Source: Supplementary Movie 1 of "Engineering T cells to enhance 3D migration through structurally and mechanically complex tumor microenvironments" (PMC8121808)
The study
The authors make elastic gels with parallel nanoscale ridges and grooves, imitating aligned tumour matrix, and test how stiffness, microtubule drugs and contractility affect T cell shape and migration. Activated primary human CD4+ T cells are used on these gels.

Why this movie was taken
It is the vehicle control (label +DMSO) for the drug-treated movies. Cells are on a polyacrylamide nanogroove gel of 50 kPa, coated with human ICAM1. Two panels: the right shows cells in transmitted light (the methods say DIC). The supplement calls the left a low-magnification view and the right a higher-magnification view, but the left looks like an image of the gel surface, perhaps its fluorescent tag, without obvious cells; this is unsure. Fine vertical lines are presumably the grooves. Scale bar 20 µm, drawn on the left panel. The clock runs from 00:00:00 to 01:41:00, marked "sec" but probably h:min:s; the methods state 10 s imaging intervals.

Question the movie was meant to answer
What shapes and protrusions do untreated T cells make on this texture, and how does their movement relate to the groove direction?

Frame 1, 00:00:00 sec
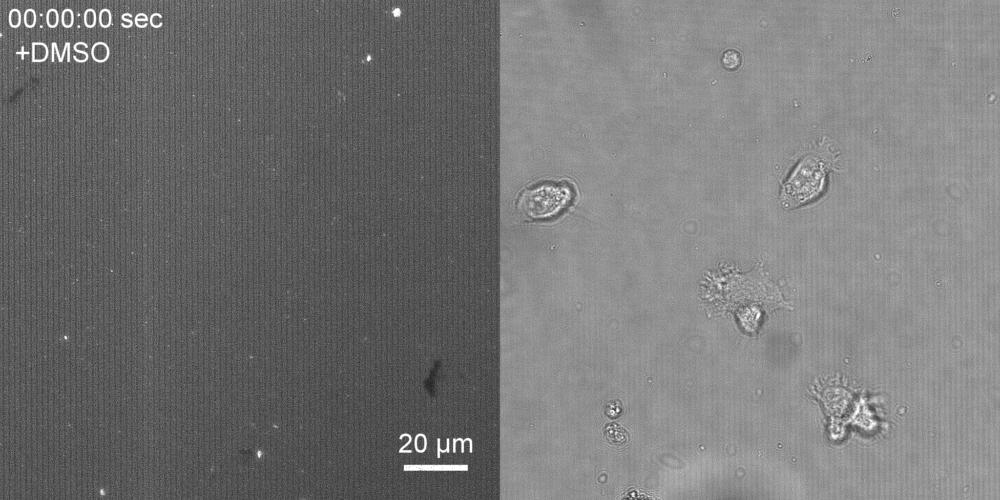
Activated human CD4+ T cells are crawling on a stiff, ICAM1-coated gel whose parallel ridges imitate aligned tumour matrix. From other work, the T cell integrin LFA-1 grips ICAM1 and couples it to actin; Arp2/3-driven actin assembly pushes out a thin lamellipodium at the front, while myosin II contracts the rear around the nucleus and uropod. Microtubules restrain that contractility, partly by holding the RhoA activator GEF-H1. This vehicle control shows how cells with these systems undisturbed balance spreading, contraction and guidance by the grooves.

Several cells are already adherent and polarised. The central cell has spread a broad, ruffled lamella on one side of a small, thick body, which probably holds the nucleus; its fan extends across many grooves rather than narrowing along one. The cell above it is more compact, with a smaller frilly front oblique to the grooves. The leftmost cell is oval, lies mostly across the grooves and has little visible lamella. Near the bottom, two or more cells touch, at least one with a fringed front. The small round bodies are unspread, perhaps dying cells or fragments. The gel-surface panel resolves the parallel texture but no cells. Shape suggests likely fronts, but one still frame cannot show travel direction.

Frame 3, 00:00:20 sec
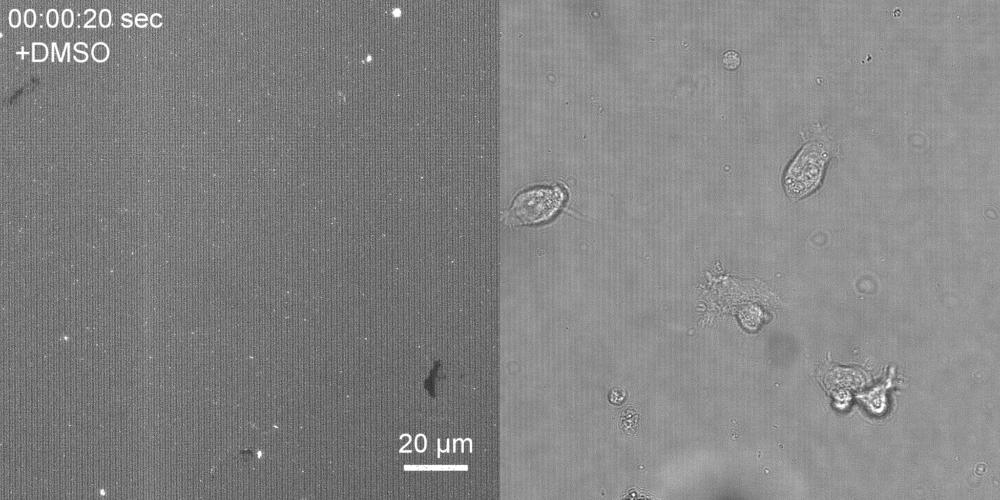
These T cells renew their fronts and carry their bodies forward within 20 s, but do not share one direction. The upper cell advances toward its frilly front, which has swung so that cell and protrusion lie closer to the groove axis. That could be groove guidance or chance steering. The leftmost cell moves mainly across the ridges, its body shifting away from a thin trailing process, probably a retraction fibre still anchored through LFA-1. Its opposite edge now bears a small fringe, so it is polarised despite its oval shape. If the scale bar applies here, both move about 3 µm, a plausible T cell speed that supports reading the clock as h:min:s.

The central cell's thick body barely moves while its fan pulls in on one flank and bristles on the other, so actin remodelling need not produce travel. In the lower cluster, the lamellar cell shifts and its neighbour extends a narrow arm. Two small round bodies move without visible protrusions, probably drifting.

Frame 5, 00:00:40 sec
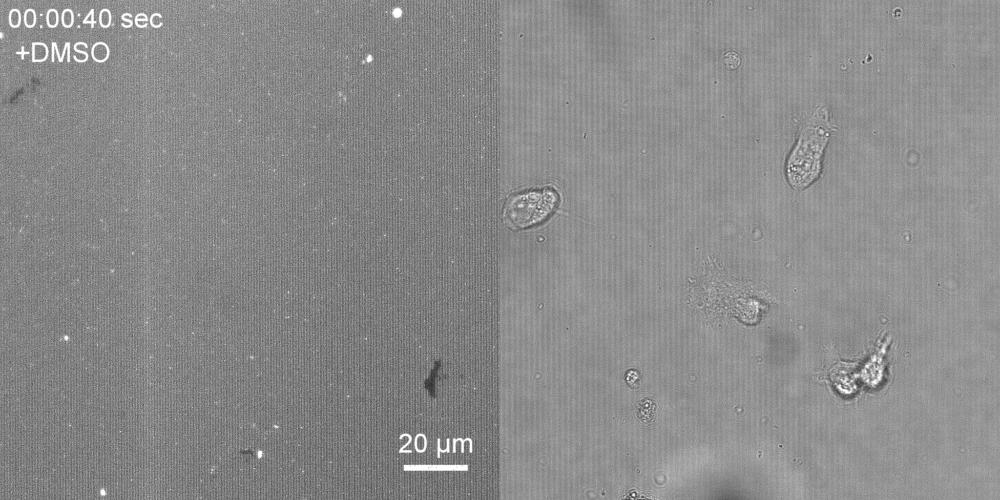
The lower cell pair moves most: the cell with the narrow arm pushes its tip farther along the grooves, and its thick body follows by several micrometres, as if adhesion at the arm were supporting contractile forward transport. Its neighbour also shifts that way while its broad lamella narrows. They still touch, so one may be pulling the other, and cell-cell contact confounds groove guidance. Over 20 s this is fast for a T cell, if the scale and clock apply.

The upper cell's front advances more than its rear, drawing the cell longer and slimmer. Its axis stays slightly oblique to the grooves, so it gained length rather than alignment. The leftmost cell continues across the ridges, its trailing fibre thinner, consistent with ongoing rear release.

The central cell flattens and extends its fan across the grooves while its body stays put, probably Arp2/3-driven spreading without effective rear traction or release. The two small round bodies shift in similar directions, supporting drift.

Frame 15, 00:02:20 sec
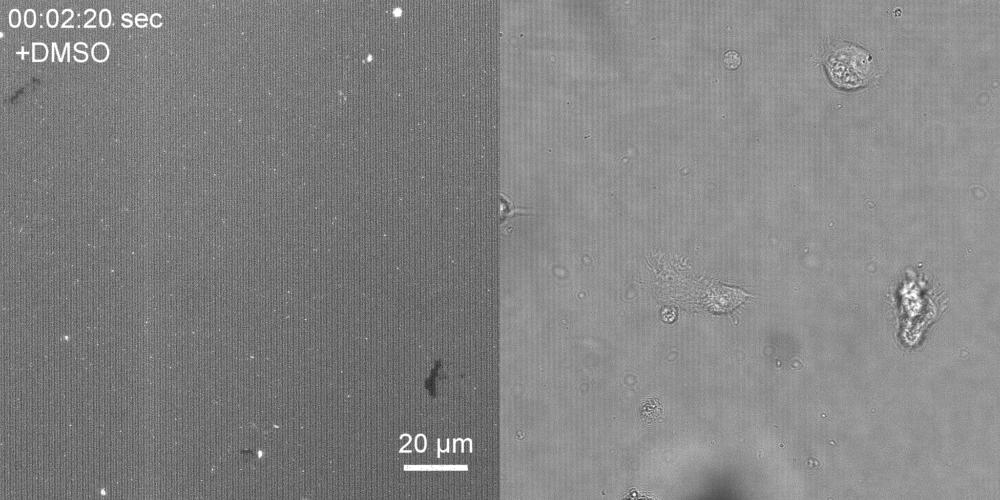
Untreated T cells now combine fast crawling with repeated reshaping, and their shape does not set their direction. The upper cell shortens from slender to nearly round, keeping a thin fringe, yet travels about 29 µm in 100 s, more along the grooves than across them (if the scale applies). Its rear therefore caught up with its front, probably through myosin II contraction and LFA-1 release, and elongation is not needed for this progress.

The leftmost cell crosses the ridges out of view, leaving its trailing fibre. The central cell's fan keeps extending across the grooves, and its body now follows, flattening and tapering at the rear, so the earlier stall in traction was temporary.

The lower pair first lines up, joined by a neck, then bunches and overlaps while travelling obliquely; contact still obscures guidance.

My drift reading weakens: one small body moves steadily until it abuts the central cell, while its neighbour hardly moves. It may be crawling or tethered.

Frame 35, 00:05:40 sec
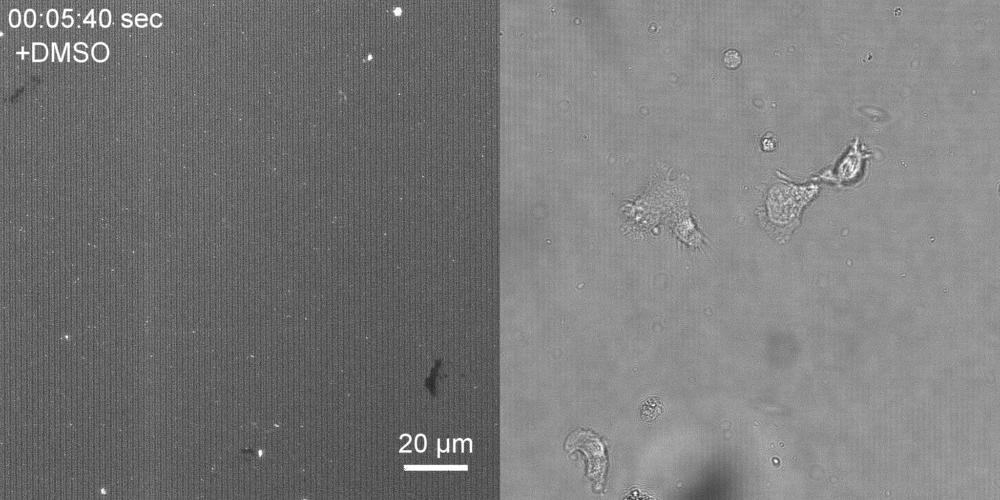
The grooves bias these T cells without holding them: each steers by replacing its active front. The central cell's fan swings toward the groove axis and its body follows, covering about 23 µm, mostly along the ridges. The front then widens and splits into two lobes, one across the grooves, while fine fibres persist at the rear. Probably two Arp2/3-driven fronts now compete.

The broad cell of the pair first climbs along the grooves, then loses that front and builds one facing across them. Its compact partner follows on a stretched neck while still extending its own protrusions along the grooves, so it may be partly towed. The upper cell elongates as it leaves along the grooves, and a new cell enters with a hooked front.

The small body that abutted the central cell reappears on its other side, about 28 µm away after 40 s and without protrusions. That favours drift over my crawling or tethering suggestion.

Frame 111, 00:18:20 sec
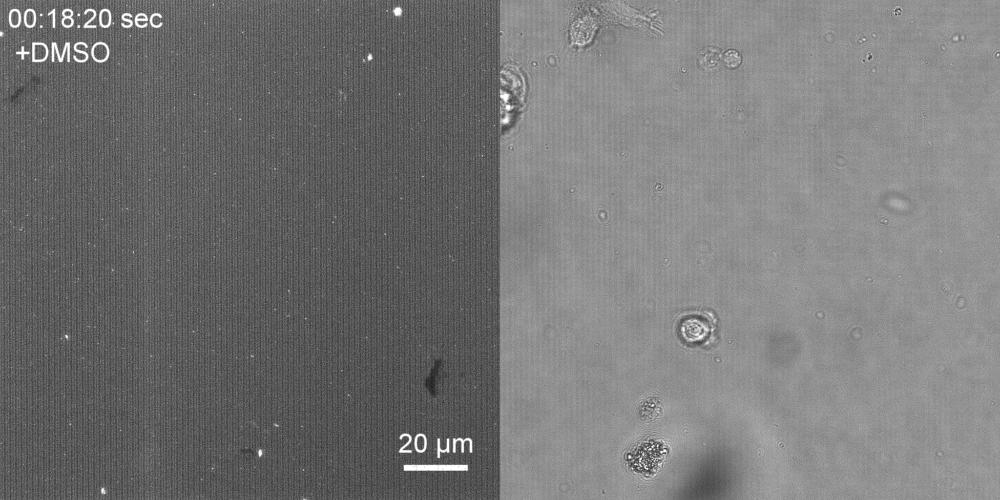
The T cell pair has come apart, so contact no longer confounds their guidance. The broad cell builds a fringed front along the grooves and leaves along them; the neck thins into a beaded thread, probably membrane tension pearling a tether drained of cytoplasm. Freed, the compact cell rounds up and stays nearly in place until about 12:40. It then leaves the other way, but obliquely: about 46 µm across the ridges for 67 µm along them, at roughly 30 µm/min, with only stubby projections. An amoeboid cell could crawl this fast, but earlier the loose small body drifted in a similar direction, so weak adhesion and carriage by the medium are also possible. Its path is poor evidence for guidance.

The central cell's front competition resolves slowly. Its body first moves mainly across the grooves; by about 12 min the fan faces along them, a constricted neck forms before the thick body, and the body follows. The fan then swings back across as progress slows, so alignment was transient.

The hooked cell crawls up along the grooves, rounds at about 11:20 and hardly moves for seven minutes, with small protrusions continuing. Probably contraction exceeds adhesion there; mitotic rounding is possible, but no division is visible. A granular, non-spreading clump, probably a dying cell, slides about 15 µm in from the field edge just after the broad cell leaves beside it, then sticks by about 15:00. The passing cell may have dislodged it.

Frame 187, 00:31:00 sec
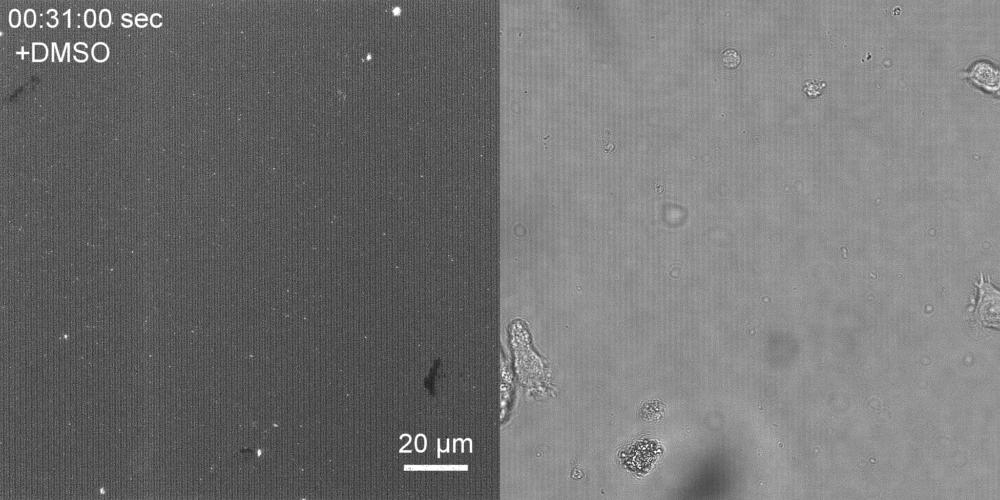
Rounding proves reversible: the stalled T cell respreads as a single cell and resumes crawling, which weakens mitosis as an explanation. A lobe appears on one side at 18:40, the body flattens as it leaves within a further 40 s, and by 20:40 the cell has travelled about 46 µm obliquely. It then runs along the grooves at roughly 17 µm/min until 22:40. Renewed LFA-1 grip and front actin assembly probably overcame excess contraction. From about 23:00 it turns across the ridges without slowing, covering nearly 30 µm in 80 s. It then stops for two minutes, from 24:00 to 26:00, with a ruffled front and a thin trailing process, before a second burst across the ridges carries it to the field edge. Locomotion here comes in runs and pauses, and protrusion continues through the pause.

A group of touching cells first extends a lobe across the grooves, then travels some 85 µm mainly along them. One is now separately visible, with a narrow rear and a fringed, slightly oblique front. Grooves may favour this route, but contact could coordinate it.

The former central cell has left view, and a spiky-fronted cell has entered opposite. The granular clump stays put and unspread, consistent with a dying cell.

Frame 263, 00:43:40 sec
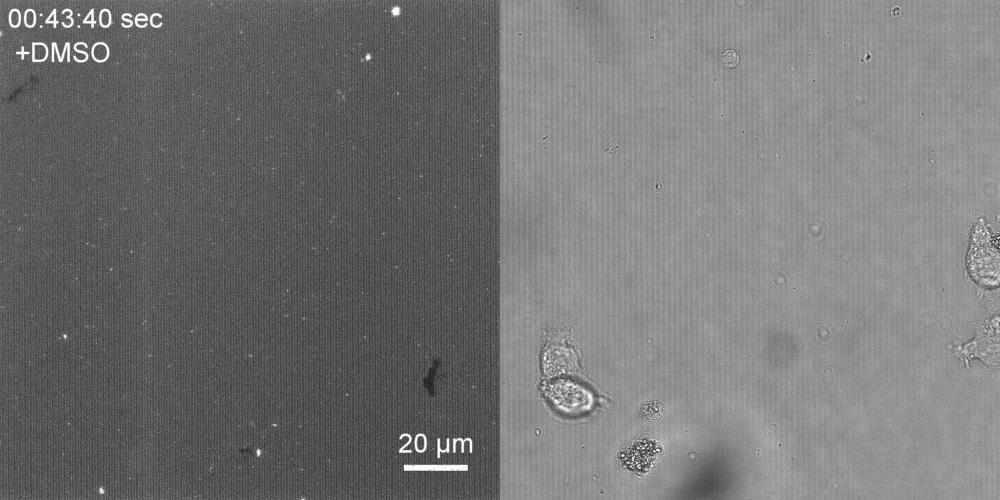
These T cells favour the groove axis at a range of speeds, and fringed fronts again predict travel. The cell that separated from the touching group follows its front along the grooves, narrow rear trailing, at roughly 8-10 µm/min (if the scale applies), and leaves.

A cell emerging at the opposite edge, perhaps the returning respread cell, covers about 50 µm along the grooves in eight minutes. It is first broad and spiky, then kite-shaped with spikes on its flank, and finally a smoother teardrop with a tapered rear. Contraction has probably drawn in the side protrusions. A dark granular body travels at its flank, probably adherent debris or a dying cell being carried. The spiky cell below lingers, now extending an arm across the ridges: protrusion again without much travel.

A flat, fringed cell and a thick one, apparently two in contact, enter from the group's side. The fringe faces along the grooves, yet they move obliquely at about 5 µm/min, so contact may be deflecting them.

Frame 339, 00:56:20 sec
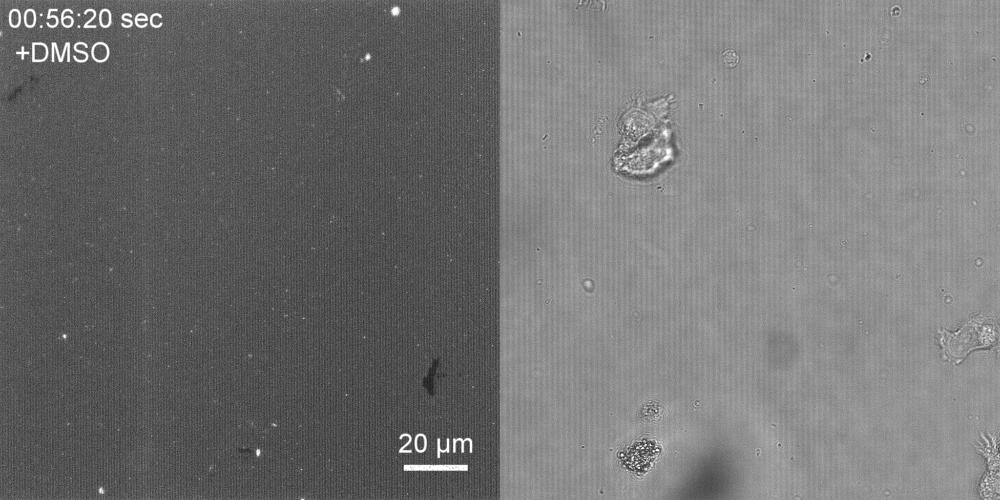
The touching pair now travels mainly along the grooves, about 75 µm along them for 25 µm across, so the oblique course I attributed to contact was temporary. The flat, fringed cell leads. Its thick partner trails at its rear, repeatedly pushing a tapered tip obliquely or across the ridges. By 54:00 the partner is elongated, and the leader's rear has stretched into a neck, as if they pull against each other through their adhesion. They bunch up again by 56:20 while progress quickens from roughly 5-6 to 9 µm/min. Probably the leader's LFA-1-anchored traction wins, with contraction drawing both together.

The teardrop cell goes the opposite way along the grooves and runs into the lingering spiky cell at about 44:20. It does not stop or turn: their outlines overlap, and it keeps about 6 µm/min as it apparently crawls over or past the other, which is visible behind it from about 49:00, close to its old place. Contact therefore need not redirect a T cell. The teardrop cell still carries its granular body at its rear and leaves at the field edge, while the cell it passed reshapes from broad to narrow with little net progress.

A granular round body passes the pair without visible protrusions at about 17 µm/min, partly across the ridges, again suggesting drift. Travel along the grooves therefore needs attachment and an active front to count as guidance.

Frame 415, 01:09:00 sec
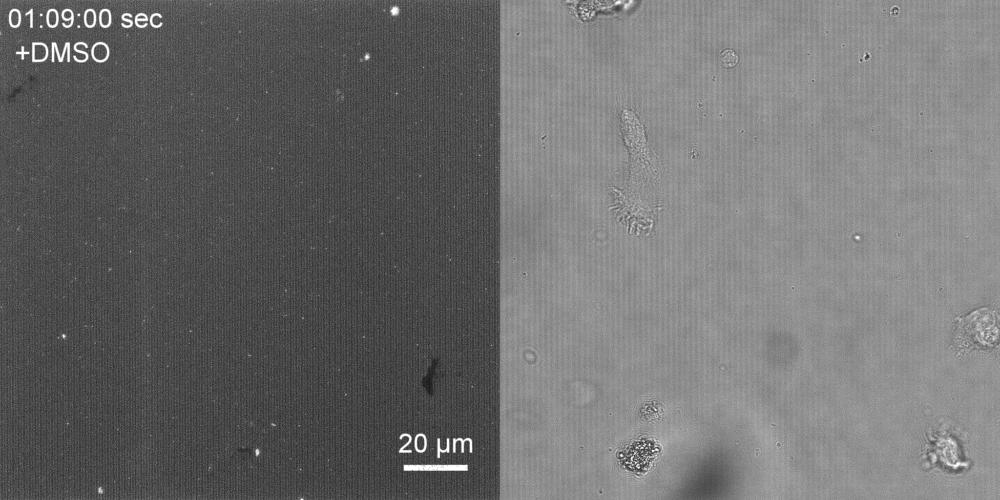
A third T cell meets the touching pair head-on, and the encounter interrupts the pair's run along the grooves. It enters from the field edge by 56:40 behind a ruffled fan that faces the pair. The pair's leader stretches along the grooves toward it and the two fronts meet at about 57:40; within a minute or so the leader has thickened and rounded, as if contact had switched its front from protrusion to contraction. The pair still advances until about 01:00:20, at roughly 7 µm/min overall, then stalls for about five minutes.

Meanwhile the third cell passes through. Its fan overlaps the leader, and at about 01:01:00 a thin lamella emerges on the far side of the pair, so it probably slips beneath them. During the stall, the thick partner stretches across the ridges without travelling, so contact can override guidance. By 01:06:40 the flat cell has separated and the pair has resumed its original course.

The flat cell is about 40 µm long and nearly parallel to the grooves. Its ruffled front and tapered rear both advance at roughly 6 µm/min, suggesting well-coupled actin protrusion and rear release. Its fringe then widens across several ridges while the body stays narrow.

Cells at the far edge reshape without clear net travel; a thick, frilled one is newly visible below. The granular clump remains stationary.

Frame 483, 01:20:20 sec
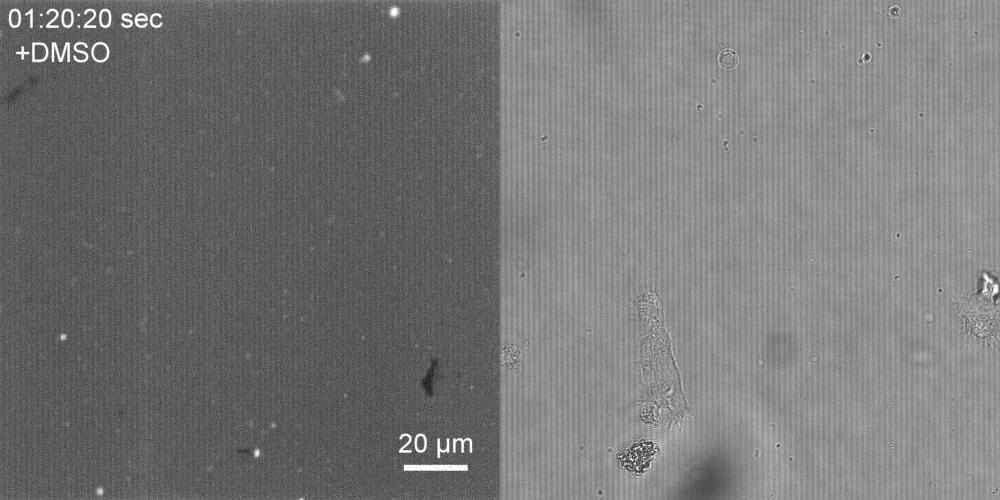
The flat T cell keeps crawling along the grooves with a steady rear and a pulsing front. Its tapered rear follows at about 5 µm/min, giving about 55 µm of progress with little sideways drift. The fringed front swings to one side by 01:12:40, then extends almost 20 µm along the grooves in two minutes. By 01:16:40 that extension is gone and a new fan faces obliquely to the other side, before the front lengthens again. The front probably samples directions through bursts of Arp2/3-driven actin assembly, while sustained contraction and LFA-1 release move the rear. The grooves therefore bias the path without fixing each protrusion.

By 01:20:20 the front reaches the small granular body beside the clump and lies on both sides of it, so this obstacle, in place since the first minute, may now affect steering. One long flank is straight and sharply edged, perhaps under tension or folded.

The pair has left. The thick, frilled cell shoots up along the grooves, crosses the spread cell at the far edge between about 01:09:40 and 01:10:40 and leaves beyond it, some 60 µm in two minutes. It changes shape throughout but makes no lamella, so it is either a fast amoeboid cell or a weakly attached one helped along by drift. The spread cell hardly moves, and a thick cell, perhaps the same one, returns to its edge by about 01:17.

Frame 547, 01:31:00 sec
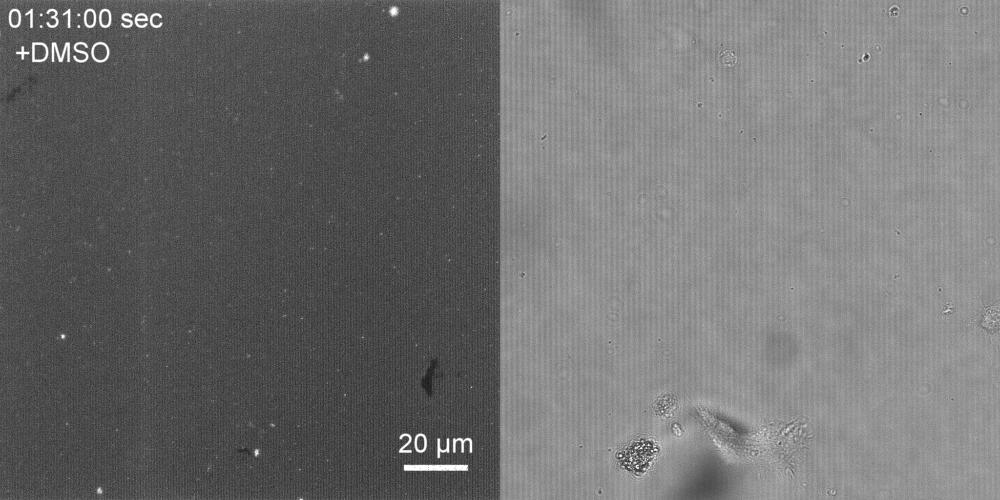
The flat T cell turns from following the grooves to crossing them, and two fronts compete before it does. By 01:22:00 its rear has closed up, shortening the cell, while a broad fan opens across the ridges against the small granular body. That body, fixed for some 80 minutes, is shifted 6-10 µm across the ridges, so the cell probably pushes or drags it. The front passes on the side away from the clump and reaches across the ridges by 01:25:00, then swings back along the grooves and spreads over the blurred dark feature. By about 01:28:00 the cell has two fronts at once, one along the grooves on that feature and one across them. The along-groove front then withdraws, and by 01:31:00 a ruffled fan faces mostly across. New Arp2/3-driven actin probably set each direction, with contraction removing the losing front; on this texture, lamellipodia not held by the grooves can win. The dark feature, possibly a dent or bump in the gel, did not stop the cell spreading onto it, but may have disfavoured that front.

The rear follows about 35 µm along the grooves, then slows, leaving a narrow bridge to the fan. As it draws away, the granular body moves back and begins to come loose.

At the near edge, probably one cell travels along the grooves, thickens and leaves. The spread cell at the far edge still lingers, changing shape. A round granular body crosses without visible protrusions, consistent with drift.

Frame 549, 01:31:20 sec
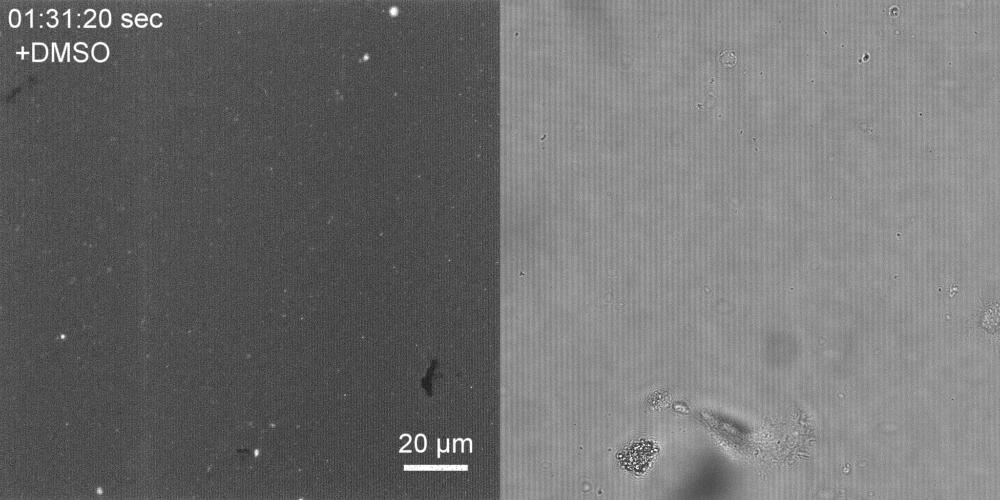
The flat T cell keeps its new heading across the ridges, pushing its front out slightly faster than its rear closes in. Over 20 s the fan spreads into a more ragged, spiky fringe, while the tapered rear shifts roughly 2 µm toward it (if the scale applies), still joined by the narrow bridge. This fits continuing actin-driven protrusion with slower LFA-1 release and contraction behind, though changes this small cannot establish a new speed or a commitment to this course.

A small oval body beside the clump moves about 7 µm and now sits just behind the cell's rear. The rear could be pulling it, but small bodies near the far edge and below the cell shift by similar amounts in nearly the same direction, so drift in the medium is more likely. The granular round body next to it shifts only about 3 µm, in a different direction, so it may be loosely held. The clump and the far-edge cell barely change.

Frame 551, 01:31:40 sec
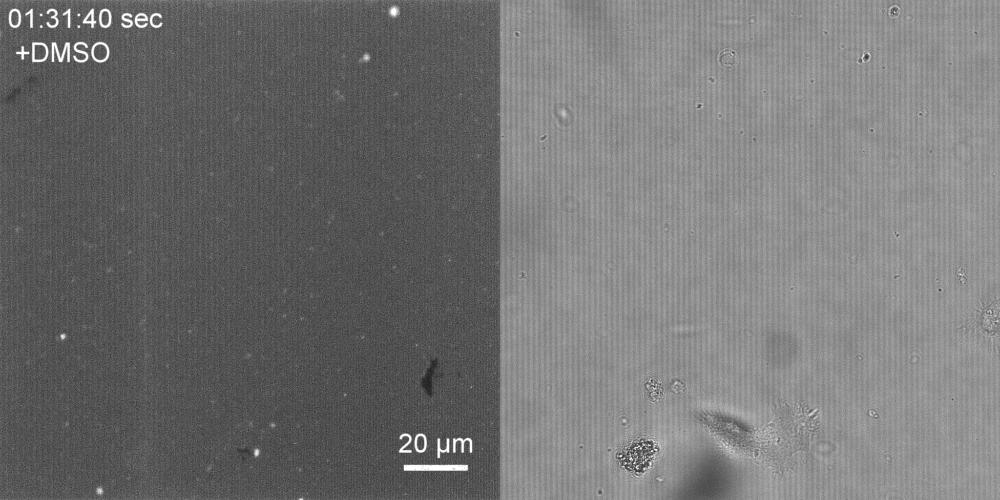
The flat T cell keeps its front across the ridges but gains little ground, mainly reshaping its fan. The fringe now has a broader spread along the grooves, with ragged projections on both flanks, while the tapered rear stays close to its earlier position. Actin is probably still renewing the lamella while LFA-1 holds the rear, so the rear advance I noted over the previous 20 s was not sustained.

The small oval body now looks round and has moved about 7 µm away from the cell's rear (if the scale applies), mostly along the grooves, which argues against the cell pulling it. Its granular neighbour shifts about 3 µm in a similar direction, and a small body near the far edge also moves the same general way, supporting drift in the medium.

The far-edge cell shows longer radiating spikes without clear displacement. These may be new protrusions or retraction fibres, although a slight focus change could also reveal them. The clump remains stationary.

